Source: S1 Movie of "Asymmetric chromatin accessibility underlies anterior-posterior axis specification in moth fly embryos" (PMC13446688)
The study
The authors assemble the Clogmia genome, profile chromatin accessibility and gene expression in single embryos during the blastoderm nuclear cycles (NC), and use RNAi to test the roles of two genes, Cal-zld (ortholog of Drosophila zelda, which encodes a ubiquitous zinc finger transcription factor) and maternal Cal-opa.

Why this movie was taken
To follow live development after Cal-zld RNAi. Five embryos lie side by side. From left to right, embryos 1, 2, 3 and 5 were injected with Cal-zld double-stranded RNA within the first hour of development; embryo 4 is an alignment control, prepared under oil in the same way but not injected. Knockdown strength can vary between embryos and is not given for these. Transmitted light, no fluorescent marker. Filming starts around NC11; the stated interval is 1 min. Imaging was stopped and restarted twice (at about 30 s and 65 s of playback), so jumps there are technical. The date stamps span about 10.8 h; the elapsed-time clock reads less at the end, probably because it was reset. Scale bar 100 µm. Embryo orientation is not stated.

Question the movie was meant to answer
How does the development of embryos injected with Cal-zld double-stranded RNA compare with that of an uninjected embryo over the same period?

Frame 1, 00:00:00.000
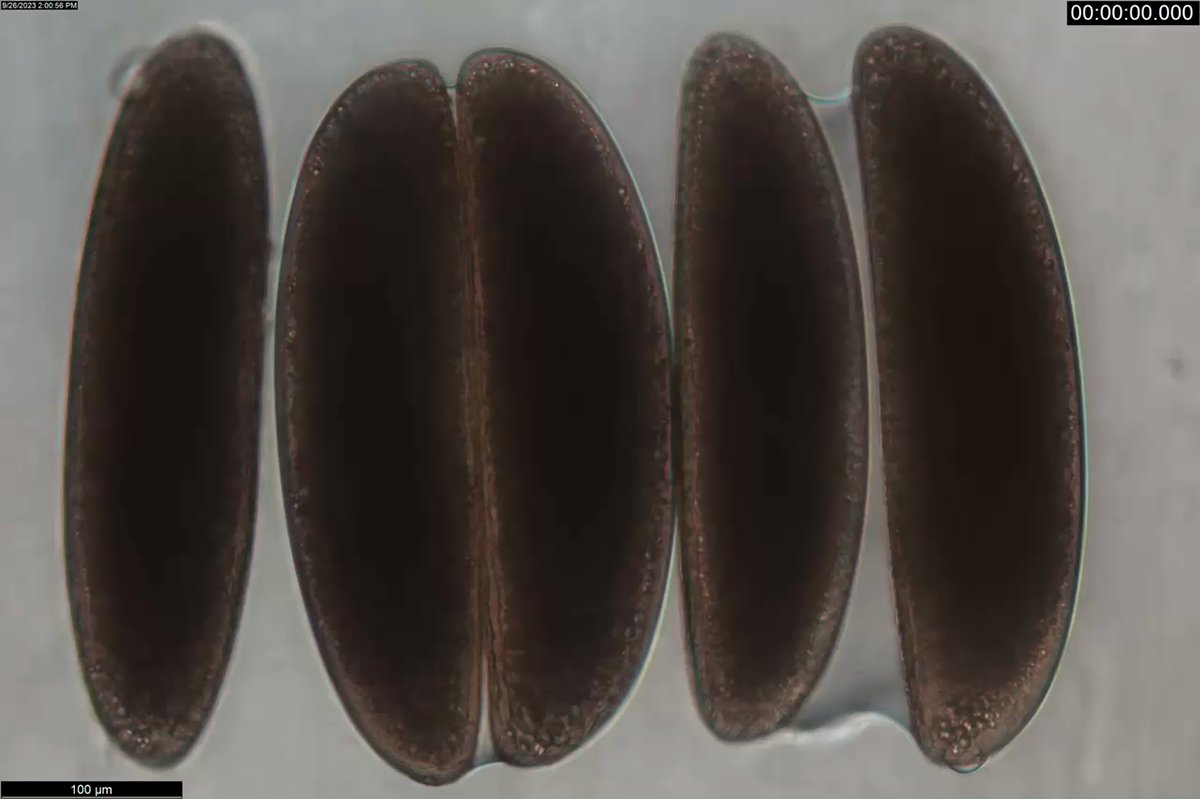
Each egg is a syncytium: the nuclei divide in near-synchrony within one shared cytoplasm, without cell membranes between them. Yolk fills the centre and blocks transmitted light, so the interior looks opaque, while the thin, paler, granular rim is the periplasm, where the blastoderm nuclei should lie around NC11. In other flies, maternal products run these fast early cycles; the cycles then lengthen, the zygotic genome switches on, membranes grow in between the nuclei to form a cellular blastoderm, and gastrulation folds that sheet.

In Drosophila, Zelda helps open chromatin at early enhancers and so primes this activation, including genes needed for cellularization. Injected Cal-zld dsRNA should trigger destruction of the Cal-zld transcript, testing whether Clogmia depends on it in the same way. The knockdown may be incomplete, and protein already present would be spared.

At this moment all five embryos look like intact preblastoderm-to-blastoderm eggs, with a continuous rim around an undisturbed yolk mass and no visible furrows or folds. Uninjected embryo 4 has no clear structural difference from the others. Individual nuclei are not resolved, so the cycle number rests on the stated staging. Embryo 5 has a small bleb at one pole, possibly leakage from injection, and coarse droplets collect there too.

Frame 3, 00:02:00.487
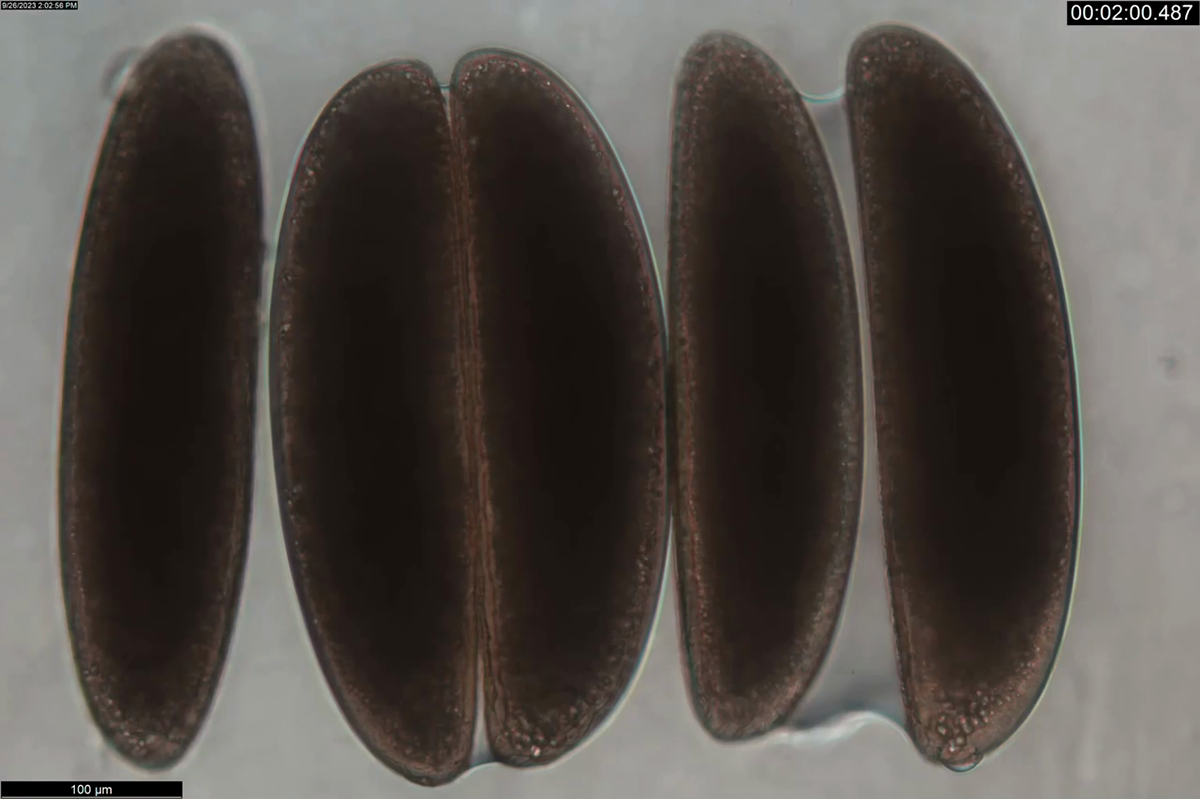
All five embryos remain syncytial-looking eggs, with no furrow, fold or retreat of the yolk, so no difference between the Cal-zld dsRNA embryos and uninjected embryo 4 has appeared. That is expected: two minutes is probably only part of one nuclear cycle, and in Drosophila loss of Zelda shows most clearly later, when cellularization needs zygotic gene products.

Granules in the periplasm have changed their arrangement slightly, for example along the outer side of embryo 2. Cytoplasmic flow linked to the nuclear cycles could move them, but the eggs also shifted a little together, and a small roll or focus change would look similar, so this is not evidence of a mitosis. In embryo 5 the bleb has not visibly grown and the coarse droplets stay at the same pole, so if the bleb is an injection leak, it is not obviously continuing.

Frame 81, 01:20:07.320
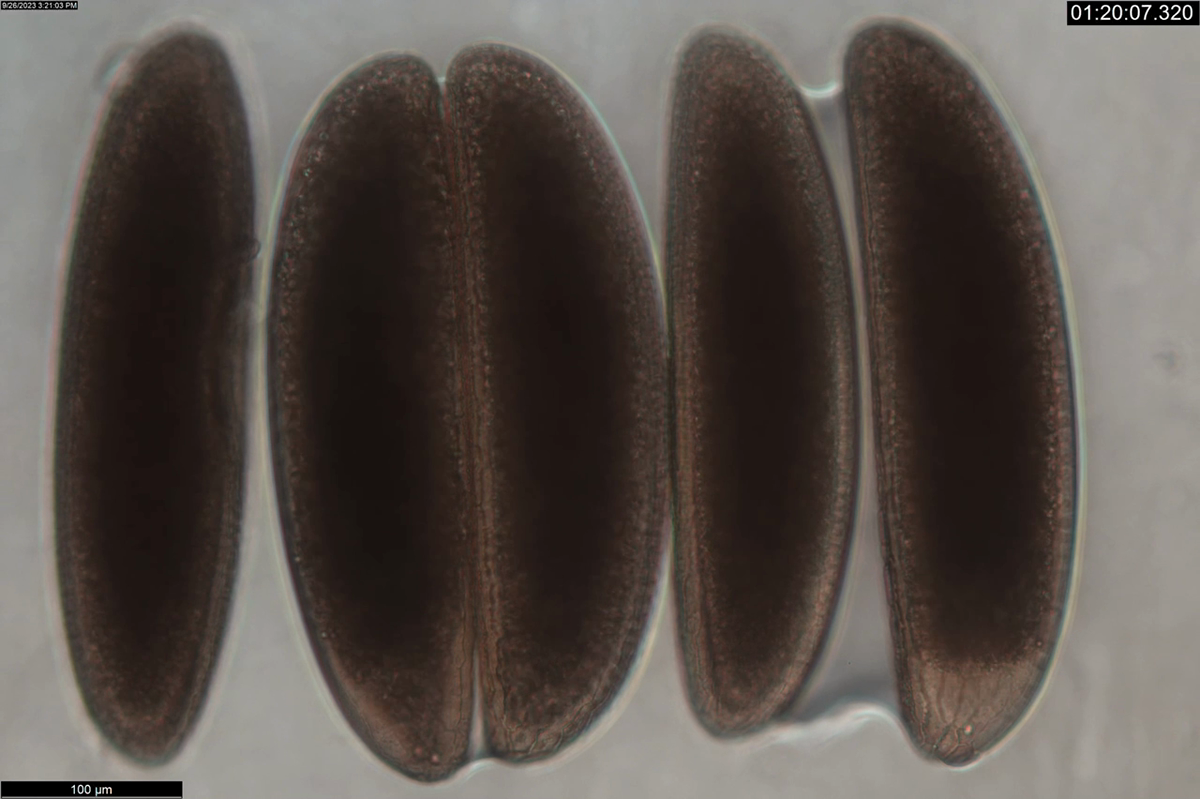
The embryos pass through a syncytial nuclear cycle, each on its own schedule. In uninjected embryo 4 the cortex loses its fine texture between about 00:24 and 00:36, then returns as repeating units roughly 7 µm apart. This fits a round of nuclear division, although single nuclei are not resolved; in Clogmia cycle 12 lasts about 37 min and cycle 13 about 73 min (PMC3883683). Similar pulses cross embryo 3 near 00:40, embryo 5 near 00:45 and embryo 1 near 00:56, and less clearly embryo 2 near 00:23 and 01:00. The dsRNA has not stopped these cycles, and the embryos are not exactly in step.

All five also show a wider clear cortex, smoothest in embryo 4 and more granular in embryos 2 and 3, partly because focus shifts near 00:30. In embryo 5 yolk leaves the droplet-rich pole by 40 minutes, refills it partly just after that embryo's pulse, and clears again by 80 minutes as most coarse droplets disappear. Cortical contraction or flow tied to division could drive this. The lines across the cap stay in place while yolk moves beneath them, so they are probably eggshell sculpture.

Embryo 1 develops a local irregularity along the side facing embryo 2, possibly leakage or cortical damage.

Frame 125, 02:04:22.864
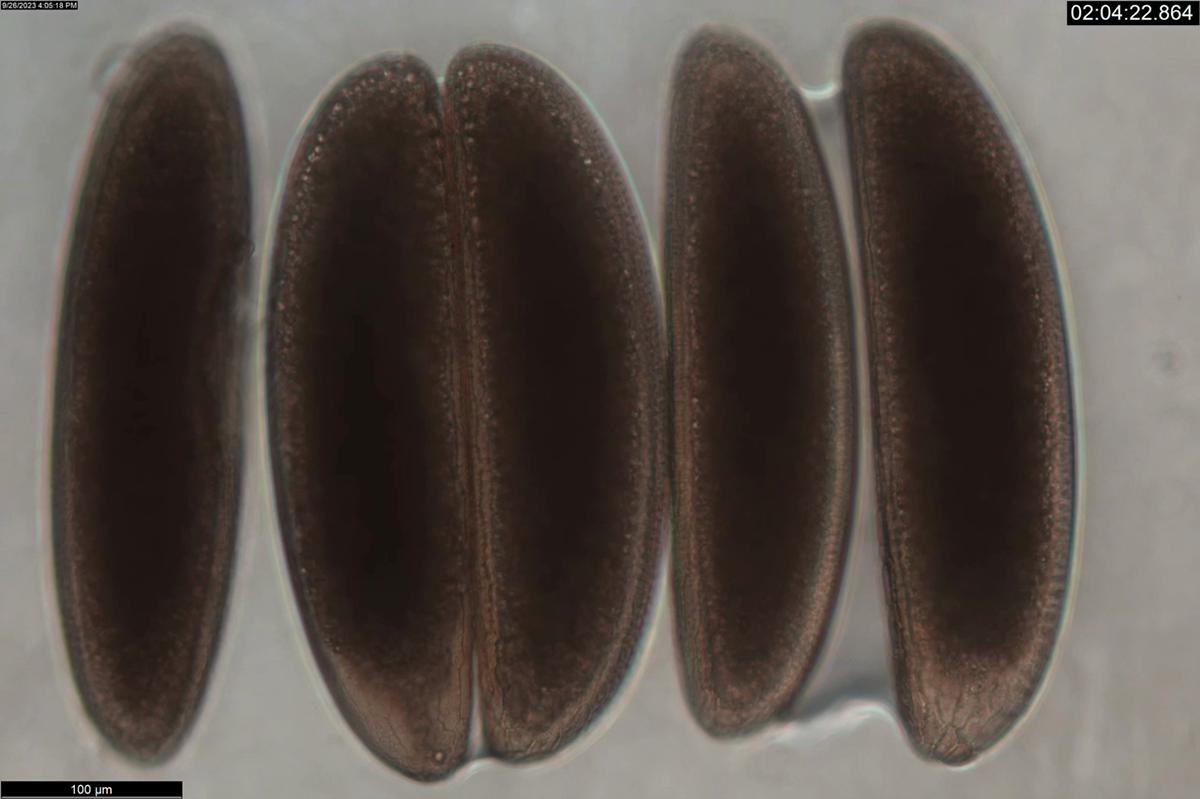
The embryos probably divide their blastoderm nuclei once more. In uninjected embryo 4 a wave crosses the cortex between about 01:30 and 01:40: the rim briefly loses its texture, then returns with units about 4.6 µm apart instead of about 7 µm. The interval of roughly 65 minutes since its previous pulse resembles Clogmia cycle 13, about 73 min (PMC3883683), so embryo 4 has probably entered cycle 14, the cycle in which Clogmia cellularizes.

The injected embryos show comparable pulses, in embryo 5 near 01:37, embryo 3 near 01:42, embryo 2 near 01:46 and embryo 1 near 01:57, so no dsRNA embryo has stopped cycling. Their rims do not become as fine: embryo 5's units remain about 7 µm apart, which suggests fewer nuclei or an earlier cycle than the control's.

No furrow or gastrulation fold forms, and yolk still fills the centre. In embryo 5 yolk granules re-enter the clear cap soon after its pulse, leaving a blurred edge; this repeats the earlier timing and favours contraction or flow tied to nuclear cycles over leakage. Embryo 2 clears a small cap at the same pole, with coarse refractile droplets along the yolk boundaries of embryos 2 and 3, and embryo 1 retains its side defect.

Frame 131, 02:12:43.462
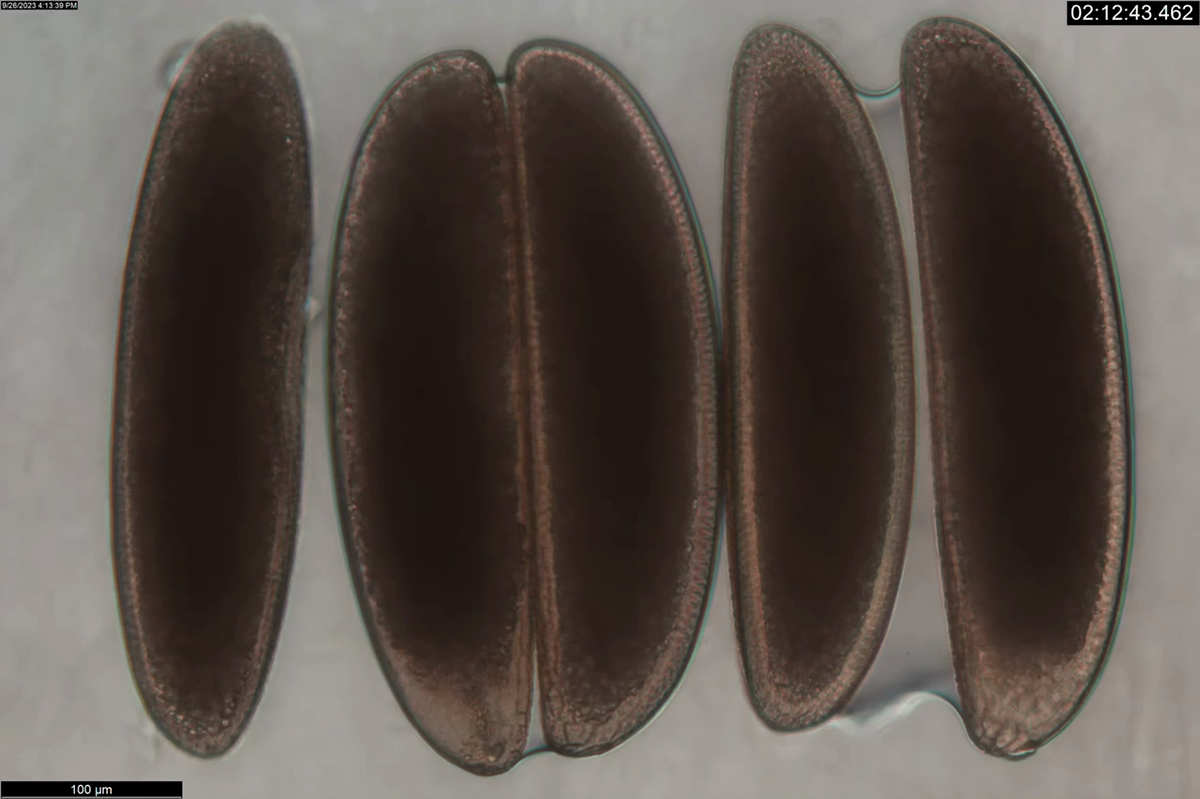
The cortex of these embryos now shows repeating units, probably nuclei with their cytoplasmic domains, or cells beginning to form, in a single layer under the egg surface. A refocus early in the interval brings them out sharply, so they need not have arisen in these eight minutes, and the pattern then holds steady. Embryo 4 has a narrow, even, finely striated rim with units about 4.6 µm apart. Embryos 3 and 5 also organize their cortex, most clearly as a scalloped row on the outer side of embryo 5, so the dsRNA has not prevented a blastoderm layer there.

The units in embryo 5 are about 6.7 µm apart, so per area its nuclei would be about half as dense as the control's, as if embryo 5 were one division behind or had lost nuclei. Embryo 3 is also coarser, at roughly 5 to 7 µm depending on where it is measured. Embryos 1 and 2 show a less regular rim.

Yolk stays out of the caps of embryos 2 and 5. The bright blocks at the tip of embryo 5 appear with the refocus at the place of the eggshell polygons, so they are not evidence of surface domains or wrinkling. No embryo folds, and completed cellularization cannot be judged. The droplet build-up in embryos 2 and 3 was probably partly a focal effect, since much of it vanishes with the refocus.

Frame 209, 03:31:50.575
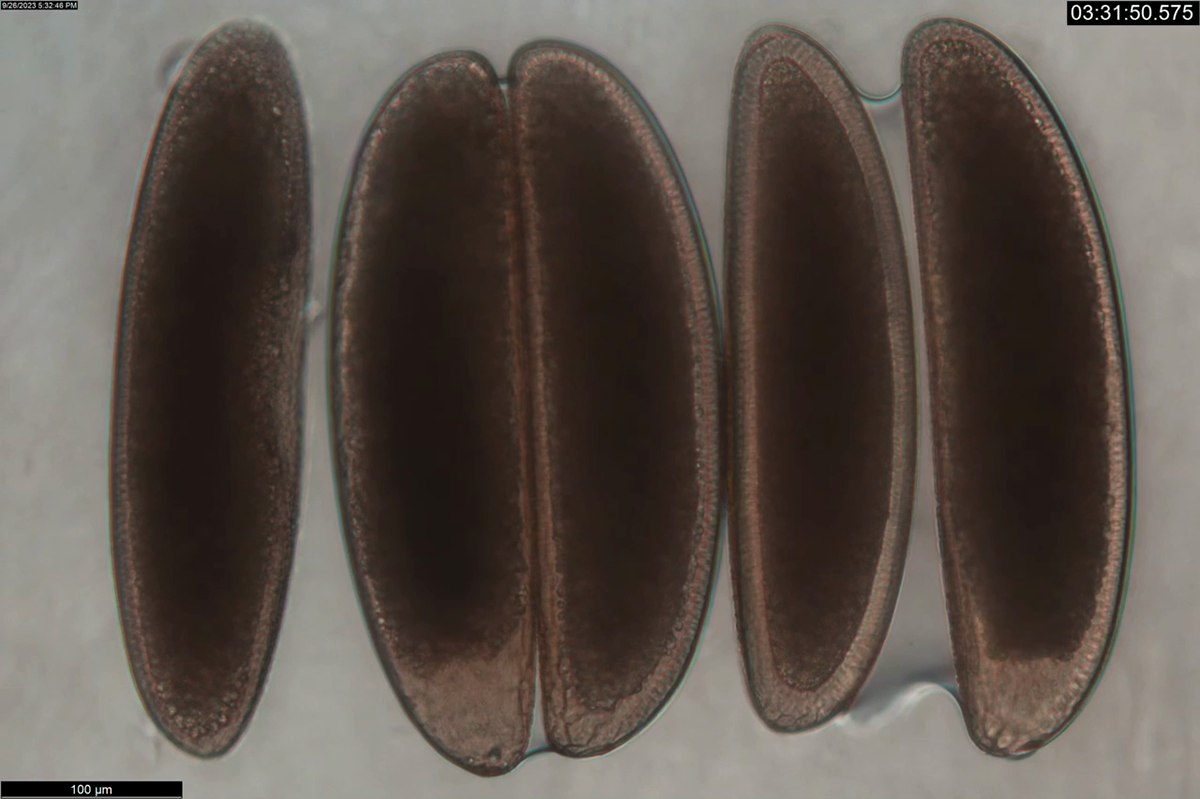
Uninjected embryo 4 is now building a tall epithelium. Its cortical layer thickens gradually, most clearly after about 02:50, into a broad, finely cross-striated band with a smooth, sharp inner border against the yolk, while the spacing of its units stays near 4.6 µm. This fits the cellularization of cycle 14, in which membranes grow inward and enclose lengthening nuclei (PMC3883683). The membrane fronts themselves are not resolved, and no fold has formed.

The dsRNA embryos do not match this. In embryo 5 the coarse units dissolve from about 02:37, first near the capped pole, and the smooth zone travels toward the other end; by about 03:17 units return there about 5.7 µm apart instead of nearly 8. This is probably another division wave, so embryo 5 still divides about an hour after the control stopped. Embryo 2 shows a similar late pulse near 02:56: yolk re-enters its cap, then retreats farther by about 03:15. Embryo 3 keeps a row of short units with an uneven inner edge, and embryos 1 and 2 keep thin rims.

This is the first difference shared by all injected embryos, and it fits Cal-zld being needed for normal cellularization. Delay clearly contributes in embryo 5 and probably embryo 2, and injection stress remains possible. Embryo 1's side defect spreads.

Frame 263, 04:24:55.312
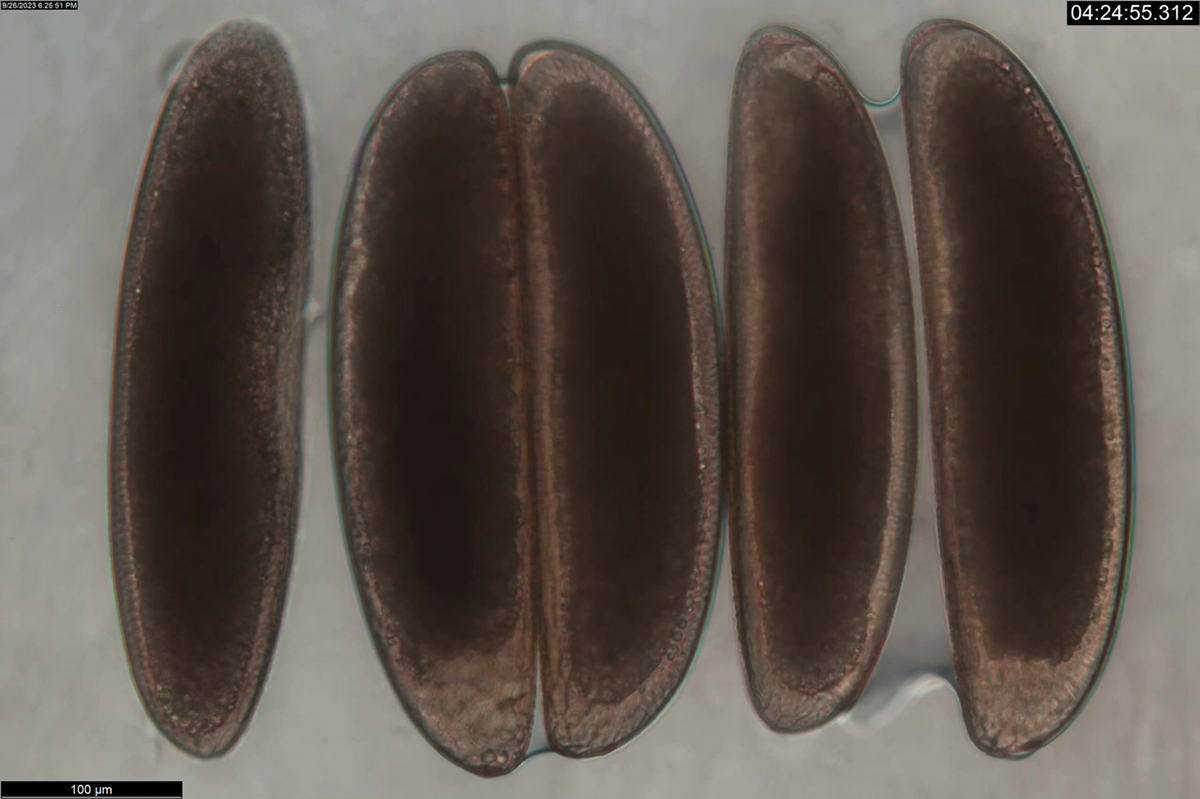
Uninjected embryo 4 has begun to gastrulate. From about 03:50 its tall epithelium thickens into a plate at the pole farthest from the later cap region of embryos 2 and 5; by 04:05 to 04:09 the plate rounds up and leaves a gap beneath the egg envelope. A step indents the yolk on the side facing embryo 5 at about the same time, and by 04:15 the layer bulges inward on the opposite side, where yolk begins to clear near the plate. In Clogmia a posterior plate thickens and shifts dorsally while ventral cells thicken, and no cephalic furrow forms (PMC3883683). So the plate is probably posterior and the side facing embryo 3 dorsal. Such movement of a connected sheet supports completed or nearly completed cellularization.

No dsRNA embryo shows this coordinated remodelling. Embryo 3 does widen its clear cortex, mainly at the pole beside embryo 2, and embryo 5 thickens its rim near the cap as the cap's yolk edge blurs. This could be delayed, incomplete cellularization or cortical disorganization. Droplets also bead embryo 5's rim, and embryo 2's cap becomes mottled. Embryo 1 barely changes. The gap is widening, consistent with Cal-zld loss, but the later divisions seen in embryos 2 and 5 mean that part of it is delay.

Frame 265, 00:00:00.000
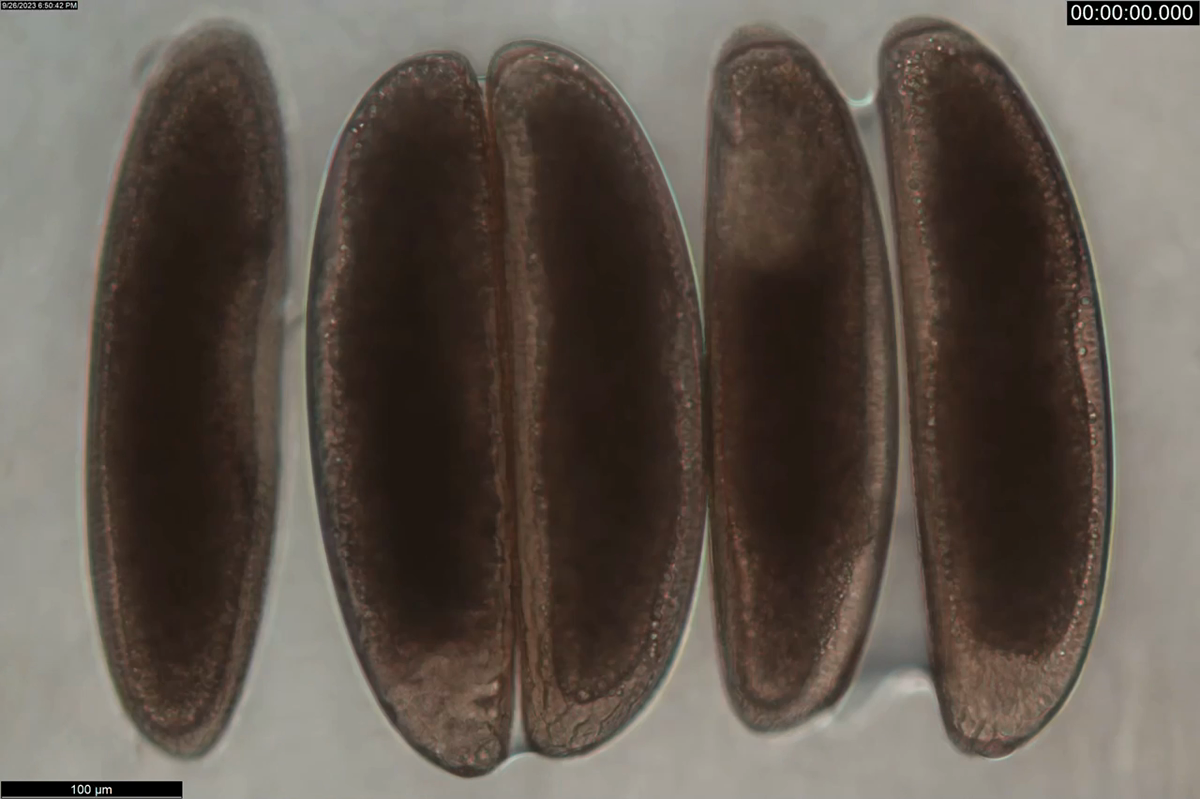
Embryo 4, the uninjected control, has gone further into gastrulation. Filming stopped and the clock reset, but the date stamps put about 25 minutes between these frames, so the intermediate steps are unseen. Yolk has cleared from a broad area beneath the plate-bearing pole, leaving a hazy pale zone with a sharp yolk boundary, and near the opposite pole a thick band of tissue now slants along the side facing embryo 5. The pale zone fits the posterior plate sinking in as the amnioproctodeal pocket and pushing yolk ahead of it as germband extension starts, and the slanting band could be ventral head tissue, as described in Clogmia (PMC3883683); neither identity can be read directly here.

The dsRNA embryos change without this coordinated remodelling. Embryo 2's cap becomes lumpier, and embryo 5's outer rim bulges locally into the yolk, which suggests poorly organized cells or cortical wrinkling. The irregular outlines now visible at the clear pole of embryo 3 match the eggshell pattern seen there before the earlier refocus, so the changed focus explains them better than cells breaking apart. Embryo 1's defect is now a smooth yolk-free strip beside a finely striated rim, so spreading damage looks less certain; delayed cellularization or refocusing could explain it.

